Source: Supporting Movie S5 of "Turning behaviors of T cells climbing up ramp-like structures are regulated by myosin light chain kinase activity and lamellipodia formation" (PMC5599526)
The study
The authors make ramp-like structures about 5 µm high, coat them with the adhesion molecule ICAM-1, film mouse T cells (DO11.10 T cell blasts) meeting and climbing them, and use inhibitors and live fluorescence imaging to ask which molecules influence the cells' direction of travel.

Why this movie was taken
It shows a cell on a flat surface, with no ramp. One T cell expressing MLC-GFP (myosin light chain fused to GFP, introduced by retrovirus) crawls on flat, ICAM-1-coated polyurethane acrylate; no inhibitor is mentioned. Single panel. Colours are pseudo-colours for relative MLC-GFP fluorescence intensity, not different markers; no colour key is printed, but the scale appears to run from blue (low) through green and yellow to red and white (high). The printed clock (mm:ss) runs from 00:00 to 02:50 over 86 frames, about 2 s apart. Scale bar 10 µm.

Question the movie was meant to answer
How is myosin light chain distributed in a T cell crawling on a flat surface, does this change over time, and does it have any relation to the cell's direction of movement?

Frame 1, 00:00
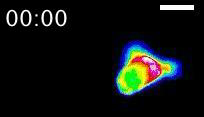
A mouse T cell blast crawls by dividing labour between its ends. At the front, actin polymerisation pushes out thin lamellipodia, which grip ICAM-1 through the integrin LFA-1. Further back, myosin II pulls on actin filaments to retract the rear, squeeze the cell body forward and restrain stray protrusions. Myosin light chain is the regulatory subunit of this motor, and its phosphorylation switches on contraction. MLC-GFP therefore shows where myosin is, but not how active it is. With no ramp to steer it, this cell can show whether myosin shifts by itself and whether any shift accompanies a turn.

The cell is already asymmetric. MLC-GFP is concentrated in a crescent along one side of the cell body, facing two low-signal extensions that point in different directions. These may be competing lamellipodia, or one may be a trailing uropod. The rounded lobe on the opposite side has an intermediate signal that dips at its centre, probably because the nucleus excludes myosin there. In T cells crawling elsewhere, myosin II is often enriched toward the rear, but a single frame cannot tell me which end leads here. Thicker cytoplasm would also raise the signal, so the crescent may partly reflect cell depth rather than assembled myosin.

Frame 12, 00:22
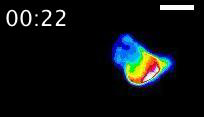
The cell is repolarising: it commits to one of the two extensions and moves its myosin to the opposite side. MLC-GFP first fades from the part of the crescent beside that extension, while a small peak appears on the far flank by 00:04–00:08. The extension then spreads into a broad, low-MLC front, clearest from 00:14 onward. By 00:22 the peak lies along the flank opposite it and the new edge has advanced about 3 µm. The rounded lobe has drawn in by 2–3 µm and the other extension by 1–2 µm, the latter probably as a trailing uropod.

Myosin's shift thus begins before the new front fully spreads, although the extension already existed. Probably, local loss of myosin tension lets actin push out there, while RhoA–ROCK signalling favours myosin assembly opposite; bulk cytoplasm shifting as the front thins could contribute. From about 00:10 to 00:18 the lobe's central dip stretches toward the new front and merges with its low-signal area. The nucleus may be sliding across, which would make the lobe, with the crescent behind it, the earlier front. Cytoplasm refilling the lobe while a thin front spreads would look similar.

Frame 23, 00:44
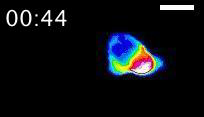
The cell consolidates its polarity, then begins to widen its front to one side. MLC-GFP falls further in the front while the strip along the opposite flank grows, until about 00:36, into a cap filling the rear body. By 00:44 that flank has moved forward by about 3 µm and the trailing tip has followed, while the far leading edge has gained about 2 µm. Myosin is therefore densest where the cell retracts, as expected if it pulls the rear in, although the body may also be thickening as it compacts. The trailing tip itself stays low, so the peak lies just ahead of it. The front now holds a dim area about 6 µm across with a patchy brighter rim, clearest from 00:34, which may be the nucleus behind a narrow lamellipodium.

From about 00:28, a small bulge at one side of the front's base spreads into a broad shoulder. MLC-GFP enters as an arm from the cap by 00:32–00:34, after the bulge appears, so here protrusion comes first. The arm may be cytoplasm flowing in, or myosin assembling to limit sideways spread. By 00:44 the cap's peak has shrunk back toward the flank nearest this shoulder, a possible prelude to a turn.

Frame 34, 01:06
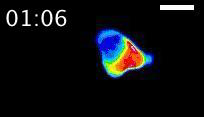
The cell's path bends by roughly 15° toward the shoulder side, but the shoulder does not become the new front and the line from tail to front hardly rotates. Instead the adjacent corner of the front pushes out, most clearly from 00:56, and its edge gains about 3 µm. The trailing tip barely moves until about 00:52, then is pulled in by a similar distance and narrows to a small knob, so protrusion leads and retraction follows.

MLC-GFP redistributes alongside. The concentrated peak beside the shoulder weakens while myosin extends up the far flank from 00:48; by 01:02 both flanks carry peaks, and by 01:06 the far one dominates. This spread slightly precedes the clearest corner advance, so myosin may help steer by tightening the far side. With one cell, that order does not prove cause.

MLC-GFP also fills the shoulder, which stays rounded, probably restrained by contraction. The low-signal oval keeps its size and has a clearer, brighter rim ahead of it, as a nucleus just behind the leading edge would.

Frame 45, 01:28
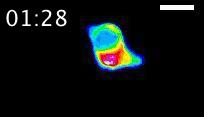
The cell shifts its myosin back to the shoulder and pulls that side in, turning the front away from it. The front edge swings away first, and a thin, low-MLC protrusion appears at the front's shoulder-side corner from about 01:08. The far-flank peak is fading by 01:16 and a new one forms at the shoulder's rear edge by 01:20; that edge retracts about 2 µm, mostly after 01:16. The trailing tip is dragged along by about 3 µm, while its base loses MLC-GFP. Myosin again becomes densest on the side away from the advancing edge, but here its concentration follows the start of protrusion, so it may reinforce a turn rather than start it.

From 01:20 MLC-GFP rises in the front lobe, leaving a dim oval, about 6 µm across, with a brighter rim. This fits a nucleus surrounded by cytoplasm squeezed forward, with only a narrow lamellipodium ahead of it. Cortical myosin, thickening or focus could also brighten the rim.

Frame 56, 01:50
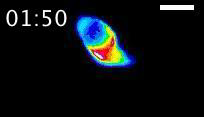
The cell moves its leading edge to the shoulder-side corner, the start of a swing back toward that side: the thin corner protrusion grows into the new front. Until about 01:40 the front still advances along its previous line; then the corner takes over, and slightly more than half of the roughly 3.5 µm gain comes after that. The trailing tip follows by about 2.5 µm. The body has not yet turned: its path keeps the same heading, and its long axis becomes straighter and more diagonal.

MLC-GFP clears from the far side of the front rim by about 01:40. A small patch in the growing corner is gone by 01:46, just as the advance speeds up, which probably leaves actin freer to push. An arm of myosin already reaches up the far flank by 01:36 and forms a second peak there by 01:50, opposite the growing corner. The strongest peak, however, stays on the shoulder flank, compressed into a narrow strip as the bulge flattens. Myosin therefore brackets the rear body, and its maximum alone does not predict direction.

The dim oval darkens but travels intact behind a slightly brighter leading band, supporting a nucleus behind a lamellipodium.

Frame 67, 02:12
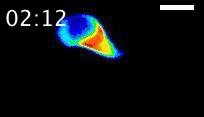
The cell continues its turn toward the former shoulder side: protrusion again leads and rear retraction follows. A thin, low-MLC protrusion at the leading corner extends fastest before about 02:00, leaving a brief notch behind it on that flank. The lamellipodium then spreads into the notch, forming a rounded lobe by 02:12. The front has gained about 6 µm and the trailing tip about 4 µm, most of the latter after 02:00, as the rear tapers into a wedge.

MLC-GFP stays behind the dim oval while its balance shifts. The far-flank peak weakens by 02:00, yet the shoulder-side peak persists until about 02:08, on the side the cell is turning toward. Only afterward does that peak fade and signal strengthen higher on the far flank. This opposite-side bias therefore follows the turn's start, and probably sustains it. A modest MLC-GFP rise at the new lobe's base could reflect inflowing cytoplasm or cortical myosin.

The oval widens and approaches the far front edge, so thin cytoplasm may add to the suspected nuclear dip.

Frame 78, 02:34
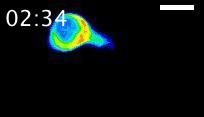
The cell continues its turn toward the former shoulder side, then compacts as its front slows. The new lobe on that side spreads by nearly 2 µm until about 02:24, then stops, while the leading edge creeps onward. The trailing tip retracts by about 4 µm, mostly before 02:30, leaving a slender, uropod-like tail joined to the rounded body by a narrowed neck.

MLC-GFP drains from this tail, and the rear wedge thins into a crescent spanning the rear body and far flank. Myosin thus remains concentrated broadly opposite the advancing lobe, but its peak weakens. From about 02:20, an arm extends from the crescent around the lobe's base, nearly encircling the oval by 02:34. It brightens modestly as the lobe stops, but most of its rise comes after 02:30, when the edge has been still for several seconds. Cortical myosin may therefore hold the lobe back once it has stopped rather than stop it, although cytoplasm squeezed forward would look similar.

The oval stays about 6–7 µm across and brightens as the cell rounds, which fits a nucleus with thicker cytoplasm above or below it better than a thin lamellipodium.

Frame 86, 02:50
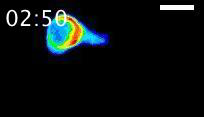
The cell turns further toward the lobe: it resumes protruding there while myosin builds up on the opposite side. MLC-GFP rises on the far flank from 02:36 and is strong by 02:40. The lobe's edge starts outward again at about 02:38, while the arm around its base is still at its strongest; the arm then fades by 02:42, leaving a low-MLC margin that has spread about 1 µm by 02:44. Fading of cortical myosin therefore does not clearly release the lobe. Protrusion may restart first, with the arm thinning as cytoplasm or myosin moves rearward. The former leading edge stays put meanwhile, so only this side advances.

The far-flank peak is highest around 02:44, then eases as MLC-GFP strengthens along the rear body, leaving a more even crescent. The rear body advances nearly 2 µm, the tail tip about 1.5 µm. The oval's signal barely changes, so general thickening is unlikely to explain the crescent's gain.

Across the movie, myosin moves around the cell without a ramp and usually settles on the side away from the advancing edge. Because it sometimes leads and sometimes follows protrusion, this one cell shows association, not cause.

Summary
A crawling T cell extends a front by actin polymerisation and, as known from other work, uses myosin II to retract its rear. This cell moved roughly 23–25 µm in 170 s, about 8–9 µm/min, while repeatedly redistributing MLC-GFP. Its speed peaked near 13 µm/min around 02:08 and fell to about 4 µm/min by the end.

At 00:00 a myosin crescent faced two low-signal extensions. By 00:22 the cell had committed to one and its myosin peak lay on the opposite flank; by 00:36 a dense cap filled the rear body. A side shoulder had begun to form by then, and myosin entered it. The path bent slightly toward the shoulder side by 01:06 and away by 01:28. From about 01:40 protrusion moved back to the shoulder-side corner, and the body turned that way only later; protrusion generally led and tail retraction followed. By 02:12 the cell was a tapered wedge with a rounded front lobe. It compacted by 02:34 as a myosin arm extended around the lobe's base, then resumed spreading. At 02:50 a myosin crescent lay behind a low-MLC oval, probably the nucleus, with a thin low-MLC tail trailing.

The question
The movie answers partly. MLC-GFP is clearly asymmetric: it is usually low in the leading region and concentrated in the rear body, ahead of the tail tip (00:44, 01:28, 02:12, 02:50). The distribution changes within about 10–20 s, without a ramp. Myosin usually settles broadly opposite the advancing edge, most clearly at 00:22 and 02:40–02:50.

The relation to turning is looser. From about 01:20 to 02:10 the densest myosin lay some 50–65° off the line directly behind the advancing front, against mostly 10–40° before and after. Myosin shifted before the clearest protrusion around 00:04–00:14 and 00:48–00:56, but after it around 01:08–01:20. From about 01:50 to 02:08 its peak stayed on the side the cell was turning toward. One cell, without a volume marker or an activity readout, shows association, not cause.

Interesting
1. The tail tip stays poor in MLC-GFP, with the peak ahead of it. The tail may be dragged by contraction of the rear body rather than contracting itself. In T cells crossing endothelium, by contrast, GFP-tagged myosin IIA was reported enriched at the uropod (PMC3777879). The pattern here is clear, but the mechanism is uncertain because a thin tail also gives less signal. A cytosolic reference dye, phospho-MLC staining and local ROCK inhibition would test this.

2. A low-MLC oval, about 6–7 µm across, rides just behind the leading edge from about 00:26, with myosin behind it; the T cell in the study's ramp movie S2 shows the same rimmed oval ahead of a myosin cap. Myosin may push the nucleus forward, as proposed for T cells squeezing through endothelium, where myosin IIA cradles it (PMC3777879). I am fairly confident that it is the nucleus, but unsure that it is pushed on a flat surface. A DNA dye with confocal imaging would identify it; acute myosin inhibition would test pushing.

3. A myosin arm forms around the lobe's base while the lobe is paused (02:24–02:36), but it strengthens mainly after the lobe stops, and the edge restarts at about 02:38, before the arm fades at 02:42. Cortical myosin may hold the lobe, yet the order argues against it gating the stop and restart. Confidence is low: there was one episode, and cytoplasmic flow could look the same. TIRF imaging of myosin and actin, with optogenetic RhoA activation at the lobe's base, would separate these.

